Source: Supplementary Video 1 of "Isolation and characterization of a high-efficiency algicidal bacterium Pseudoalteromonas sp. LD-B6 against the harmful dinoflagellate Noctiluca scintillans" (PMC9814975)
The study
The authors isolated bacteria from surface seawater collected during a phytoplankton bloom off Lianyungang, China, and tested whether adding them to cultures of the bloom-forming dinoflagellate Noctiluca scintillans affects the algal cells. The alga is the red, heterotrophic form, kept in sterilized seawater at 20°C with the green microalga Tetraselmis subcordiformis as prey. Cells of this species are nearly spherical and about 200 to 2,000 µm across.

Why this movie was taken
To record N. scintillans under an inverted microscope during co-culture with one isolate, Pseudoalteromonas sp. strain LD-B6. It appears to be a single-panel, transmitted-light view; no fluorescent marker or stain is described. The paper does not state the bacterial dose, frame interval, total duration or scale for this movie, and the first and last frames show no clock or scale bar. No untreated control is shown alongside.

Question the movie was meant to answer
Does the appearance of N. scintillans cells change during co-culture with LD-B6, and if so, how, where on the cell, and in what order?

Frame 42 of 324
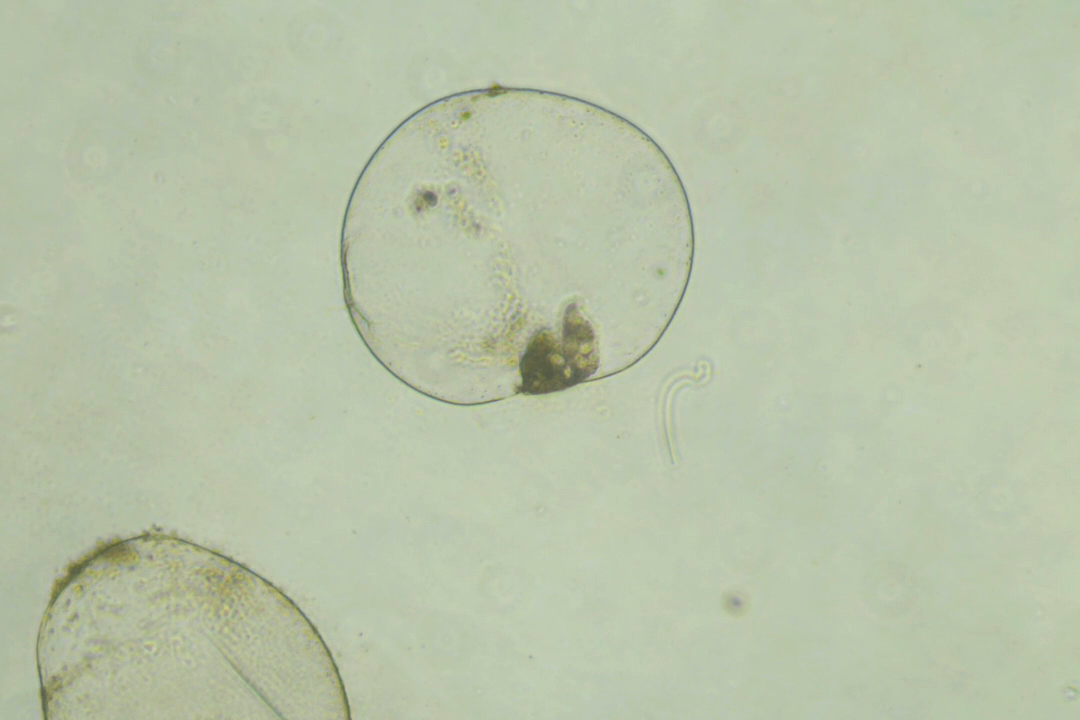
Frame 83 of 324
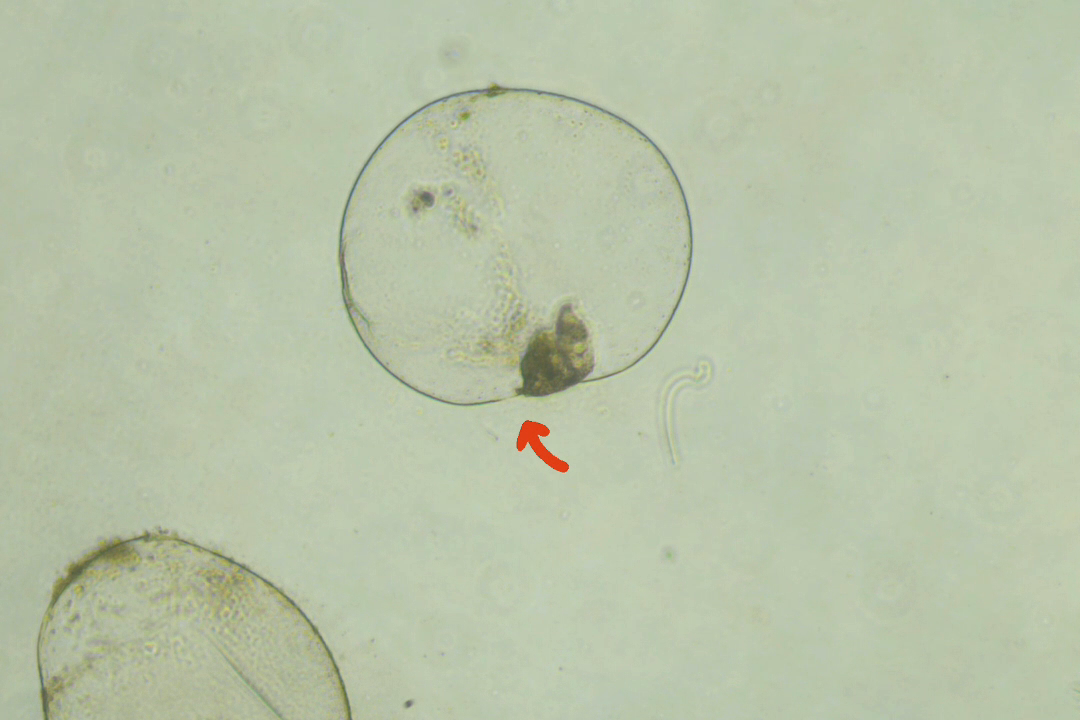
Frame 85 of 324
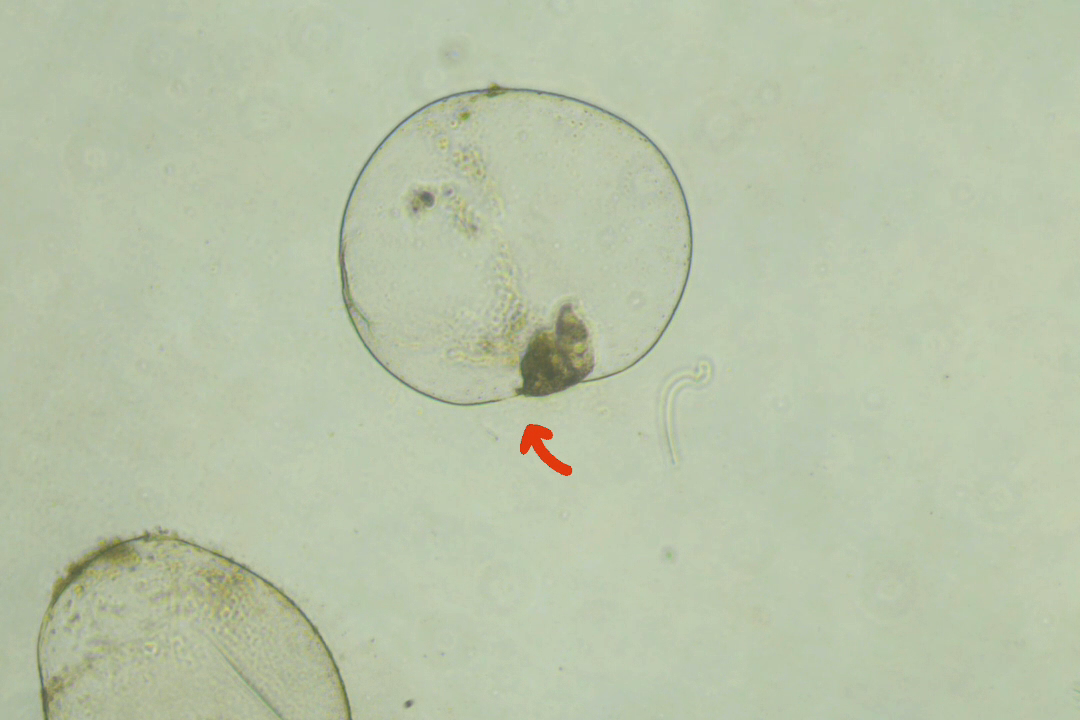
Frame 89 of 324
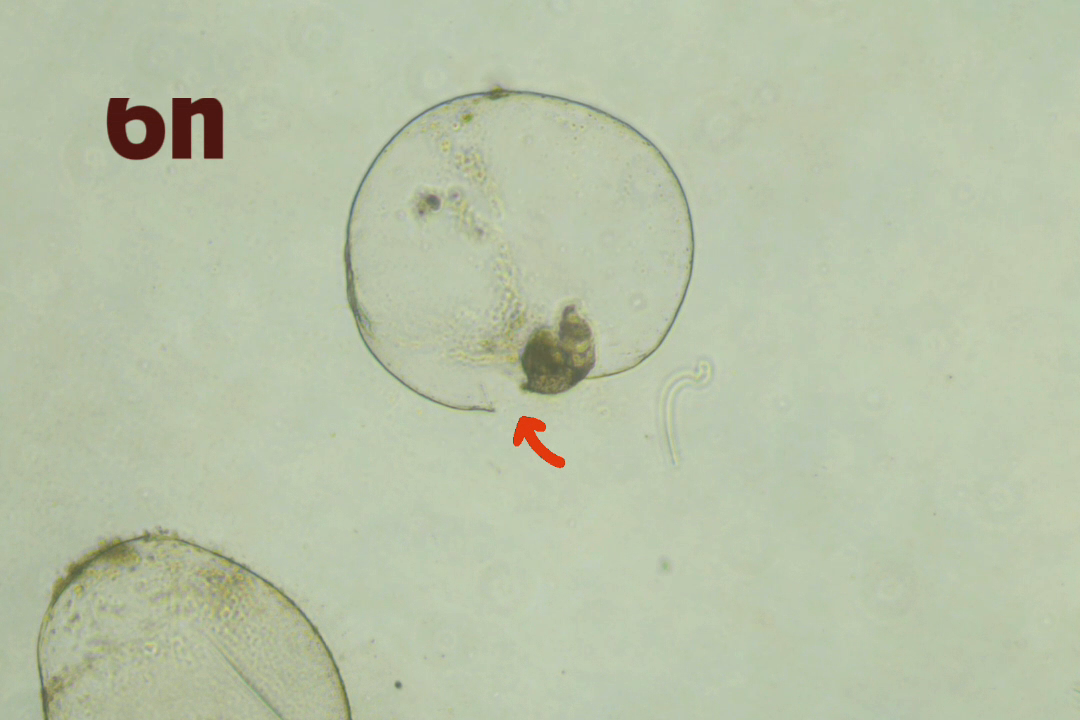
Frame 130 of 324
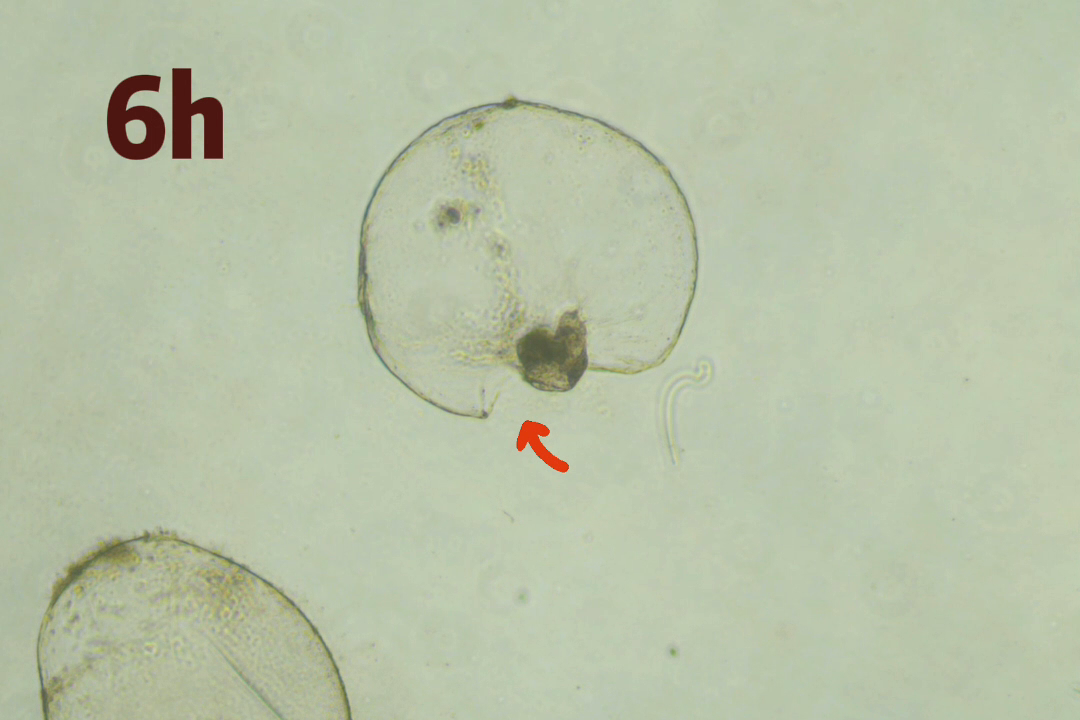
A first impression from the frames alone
Pellicle opens abruptly at one site beside the mouth while the rest stays intact. The margin is continuous at frame 85. By frame 89 it ends in a free edge with a clear gap beside the oral mass, and the frame-by-frame notes place the change at 85-86. Elsewhere the envelope remains a closed, smooth line. Bulk enzymatic dissolution would be expected to thin or roughen the pellicle in many places, so a single failure point suggests the oral junction is a mechanical or chemical weak spot. That is inference. A natural opening of the oral lips, or handling or osmotic damage, remains possible, and no control is shown.

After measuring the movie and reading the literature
Sea-sparkle cell tears beside its mouth
One Noctiluca cell, filmed with an alga-killing bacterium, tore open at one visible spot beside its mouth, where its outline had already been fading, and then slowly deflated; why it tore there is untested.

This rests on one cell, one opening and one movie, without a filmed control. The decisive test, mapping first openings in many treated and untreated cells, cannot be run here.

Noctiluca is a thin-walled balloon with its cytoplasm gathered at the mouth. In this cell the outline is closed through frame 85; at frame 86 it ends in a free edge about 30 pixels from the dark oral mass. Debris moves in ordinary steps across that moment, so it is not a splice. The authors slowed this stretch about threefold, and the opening is complete within one source image of unknown duration. The seemingly sudden collapse near frame 202 coincides with a return to faster playback.

The pixels that meet the left oral corner fade before they tear: contrast falls from 36 to 12, mostly in the first 50 frames, and the faded strip grows from 6 to 13 pixels, then holds for about 35 frames. The opposite oral junction and the neighbouring cell do not fade, nor does any other sampled direction lose half its contrast. Projected area is flat beforehand and falls 22% by frame 201. A local failure and leak fits better than a swollen burst, and a mouth opening normally would be expected to close again.

Some measurements cut the other way. The cell's rim shifted 3-4 pixels and an inner blob 8.5 pixels while the strip was fading. Part of the strip's growth is therefore movement past a stationary corner, and rotation might dim it without thinning. My first landmark tracking understated this. 'The rest stays intact' also needs narrowing: a fold is present from the start, and wrinkles right of the mouth begin by frame 89 and spread.

What is seen, then, is where and in what order this cell failed. That the oral mass pulled on a thin edge is inference from its consolidation and from granules moving away from the fixed corner. In populations, untreated Noctiluca survive 12 h while culture or supernatant kills them, so death is treatment-linked; the tear site might still be where any dying cell gives way.

The paper reports the break at 6 h and its expansion, and its arrow marks the spot. It does not name the oral edge or the fading. It reads the movie as showing the cell wall is the main target, and mentions degrading enzymes, yet thinks its heat-tolerant compound is unlikely to be protein; the movie alone cannot establish wall digestion. A partial membrane break before lysis is described in Karenia with another Pseudoalteromonas. This is a well-resolved single case of a known kind.

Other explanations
1. Any dying Noctiluca fails at this place, whatever killed it: about 45%, compatible with the mechanical explanation. For: no filmed control; fold and condensed oral mass present at frame 1. Death itself is treatment-linked in population: blank and control stay near 10 cells per mL for 12 h, 2% culture falls to about 1, and supernatant acts like whole culture while washed bacteria do little. Those counts say nothing on rupture site.
2. Handling damage or death of this cell unrelated to the treatment: about 12%. Low because controls survive; not excluded for one filmed cell.
3. Fading produced by rotation, with a true tear that merely happens there: about 30% as the account of the fading. For: a check movements. Against: the opposite junction keeps its contrast.
4. Normal opening of oral lips: about 7%. For: position, Y-shaped edge. Against: no closing, collapse follows.
5. Swelling burst: about 10%. Against: projected area flat within 0.5%; depth unmeasured.
6. Bulk dissolution alone: about 10%. Against: contrast kept elsewhere. Contrast is not thickness, and uniform weakening could still fail first at one place.
7. Editing, focus or drift artefact for the opening: under 2%.
These overlap and do not sum to 100%.

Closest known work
Nearest: PMC9814975 (source, opened): same cell, same rupture near 6 h and its expansion, arrow at the site. Left as new: naming the oral edge, the one-sided fading beforehand, the flat area before and slow deflation after, and the playback change; all from one cell.
PMC9241683 (opened at passages): Pseudoalteromonas FDHY-MZ2 on Karenia mikimotoi; lysis 'started with the partial breaking of the cell membrane', then cracking, swelling, bursting. Same: local break first. Differs: species, still images, swelling, no mapped site.
PMC3953379 (opened at passages): palmitoleic acid on Alexandrium; shrinkage, wrinkling, wall and membrane partly dissolved. Differs: no single opening.
PMC10301915 (opened at passages): N. scintillans lysis with Alexandrium minutum; no site in the passages read.
PMC9723592 (opened at passages): nothing on mouth rupture.
Keawtawee et al. 2011 (cited) was not found by search and not read. PMC4070682 seen only as a search result. Older Noctiluca anatomy is probably outside the open collection, so absence in print is weak evidence.

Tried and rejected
Splice or lost time at 85-86: rejected. Field drift at the opening: rejected, rod fixed within 0.2 px over these frames; over frames 1-85 it is not fixed, about 2 px. Focus loss as the cause of fading: rejected by the margins that kept contrast, including the right oral junction and the neighbour. Swelling: not seen in projected area. Lip movement: unlikely. Frame-to-frame landmark tracking in a check underestimated motion (rim about 1 px, blob 7 px), probably by rounding; direct registration in a check gives rim 3-4 px and blob 8.5 px and replaces it. Only the independent granule detections of a check are kept. Tip tracking after about frame 120 and the a check corner finder were unreliable and not used. A check contrast at 240-265 degrees was cut off by the radius range and repeated in a check. Stretching against rotation: tried, unresolved.

